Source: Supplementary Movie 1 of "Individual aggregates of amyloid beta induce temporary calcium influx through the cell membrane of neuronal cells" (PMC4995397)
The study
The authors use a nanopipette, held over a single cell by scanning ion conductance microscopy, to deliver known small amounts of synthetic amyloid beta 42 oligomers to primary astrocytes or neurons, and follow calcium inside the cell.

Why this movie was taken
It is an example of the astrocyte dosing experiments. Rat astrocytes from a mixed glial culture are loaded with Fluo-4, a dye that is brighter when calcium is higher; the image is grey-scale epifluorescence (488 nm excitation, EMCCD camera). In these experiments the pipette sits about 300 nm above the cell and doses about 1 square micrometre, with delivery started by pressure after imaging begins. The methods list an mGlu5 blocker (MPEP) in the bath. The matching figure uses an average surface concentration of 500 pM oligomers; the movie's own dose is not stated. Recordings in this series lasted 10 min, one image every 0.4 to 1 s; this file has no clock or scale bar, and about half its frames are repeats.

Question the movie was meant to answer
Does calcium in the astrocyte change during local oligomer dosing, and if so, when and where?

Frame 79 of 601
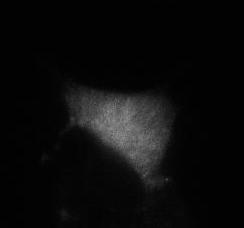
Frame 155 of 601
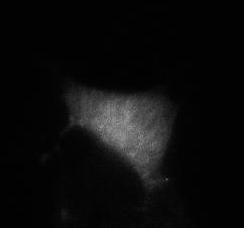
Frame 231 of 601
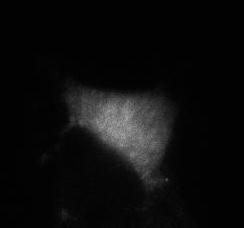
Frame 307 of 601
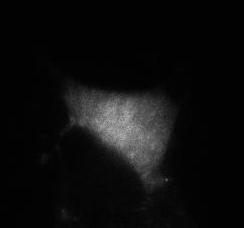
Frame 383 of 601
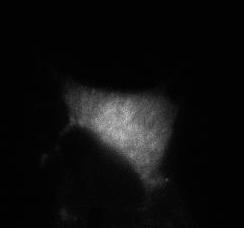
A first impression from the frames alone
Fluo-4 climbs in a slow, near-linear, cell-wide ramp with no plateau, spike or wave. Seen: signal above background rises from about 4% over its starting level at frame 79 to 25% at 307 and 55% at 601. All body regions gain together, with no front or point of origin. Established: IP3-driven release in astrocytes usually gives transients or oscillations, and a fixed small leak should settle as pumps speed up. Inference: entry or leak keeps growing, for example as oligomers accumulate in the membrane, or extrusion gradually weakens. That a contact of about one square micrometre might raise calcium throughout the cell makes this the main event, but delivery is unmarked and dye activation, cell-volume or focus change could mimic it.

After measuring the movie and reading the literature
Slow astrocyte calcium ramp, already in the paper
In this one movie, a cell dosed with amyloid beta at a tiny spot brightens slowly by about 55% with no spikes, which is the steady rise the paper already reports, but dim areas outside the cell brighten by a similar share, so the movie alone cannot show that the dosing caused it.

What is missing comes first. This file holds one bright cell, no mark for the start of dosing, no undosed control and no second dye. It can show a brightening; it cannot show its cause.

The brightening is real. Signal above display black rises 4% by frame 79, 24% by 307 and 55% by 601, in 44 of 44 tiles across the cell body. No whole-cell spike of about 1% or more occurs; injected spikes of that size were recovered, 0.5% ones mostly were not. Outline, sharpness and texture hold steady and drift is half a pixel. The one bright particle fades, unevenly, so lamp or display gain is an unlikely cause.

The claim that regions gain together fails. A central disc, probably the nucleus, gains about 66% against 43% in cytoplasm, and leads from the first frames. Average cytoplasm bends upward near frame 45, but several parts were already climbing. Dye behaviour fits the disc best; real nuclear calcium is not excluded.

Dim areas outside the cell speak against a dose-only reading: 55 of 55 tiles rise, and their fine structure gains as much as the cell's own. In simulation, stray light and JPEG loss did not produce this in two areas; a third failed that test and was dropped. The areas may be neighbours or thin parts of the same cell.

The source paper already reports the ramp as a 'steady rise' and 'calcium trickle', citing this movie with Fig. 3A-C, which appears to show this cell. In other cells buffer alone gave falling traces, and clusterin and an amyloid nanobody blocked the rise. Net calcium gain is therefore about 70% likely here, and causation by the oligomers in this cell about 50%. Two points in the figures weaken the support: the recovery trace in Fig. 5 drops near 155 s, before the stated removal at 300 s, and Fig. 4's panel labels conflict with its legend.

A leak that keeps growing, or failing extrusion, is untested and not needed. Ionomycin also ramps almost linearly, and the control decline can make a straight rise look accelerating. The cell differs from the text's average, steep for 100 s and then flat or falling.

The nearest other work, in slices, found slow rises without spread to neighbours. What remains new is small and rests on one movie: an early central zone and brightening outside the cell. An undosed neighbour at full bit depth, a marked onset and a lifetime readout would decide. The supplementary PDF was not available.

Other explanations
1. Field-wide rise not specific to the dose (bath, warming, illumination response, pipette approach): about 20% as main cause. For: 55 of 55 dim tiles rise, and fine structure at 40-80 px gains 1.73x. A simulation with smooth stray light plus JPEG compression left fine-structure gain at 1.00-1.01 in the lower left and lower right areas, while a true 1.5x gain was recovered as 1.40-1.51, so neither mimics it there. In the 'dark cell' area the simulation gave a false 1.63-1.67, so that area is dropped. Limit: JPEG is only a stand-in for the movie's codec. Against: buffer controls fall in the paper.
2. Spread to coupled neighbours, or dim areas being thin parts of the same cell: about 25% for some spread. For: the same measurements. Against: separate cells not shown; the lower left object moves independently (r=-0.09); slices showed no spread.
3. Dye effect in the disc (redistribution, late de-esterification, less bleaching): about 55% for the disc excess, about 5% for the whole ramp. For: disc-minus-cytoplasm excess shows no bend at 45 and slows later (best bend 97-105). Alternatives: real nuclear calcium, thickness, or pipette position; the identity of the disc as the nucleus is inferred.
4. Focus, drift, lamp or display gain: under 5%.
5. Volume loss: under 5%; area 5030 to 4997 px, height unmeasured.

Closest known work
PMC4995397 (opened, source): reports and illustrates this ramp, apparently in this cell. Left over: the early central disc and brightening outside the body.
PMC5766740 (opened in passages): 10 min local amyloid beta in slices doubles basal astrocyte calcium, lifetime imaging excludes volume and focus effects, and no spread to neighbours; differs from the brightening outside the body here.
PMC5745229 (opened in passages): same pipette assay with CSF and synthetic aggregates; the passages give integrated influx, not ramp shape.
PMC4405540 and PMC6373492 (abstracts only): nuclear against cytoplasmic Fluo-4 signals in cardiomyocytes; leads only.

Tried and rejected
Lamp or display-gain rise: rejected, though the particle's fall is uneven. Focus and drift: rejected. Spikes of 1% or more: none, with injected spikes recovered. Point of origin: not resolved. Stray light or JPEG loss as cause of neighbour gain: rejected in simulation for lower left and lower right, not for the dark-cell area, now dropped. Frame 1 brightness: constant offset. Top rim in gain maps: drift, unused. Onset order of dim areas: too noisy. Movie 2: wrong experiment. Fig. 5 as clean support: withdrawn after enlarging.

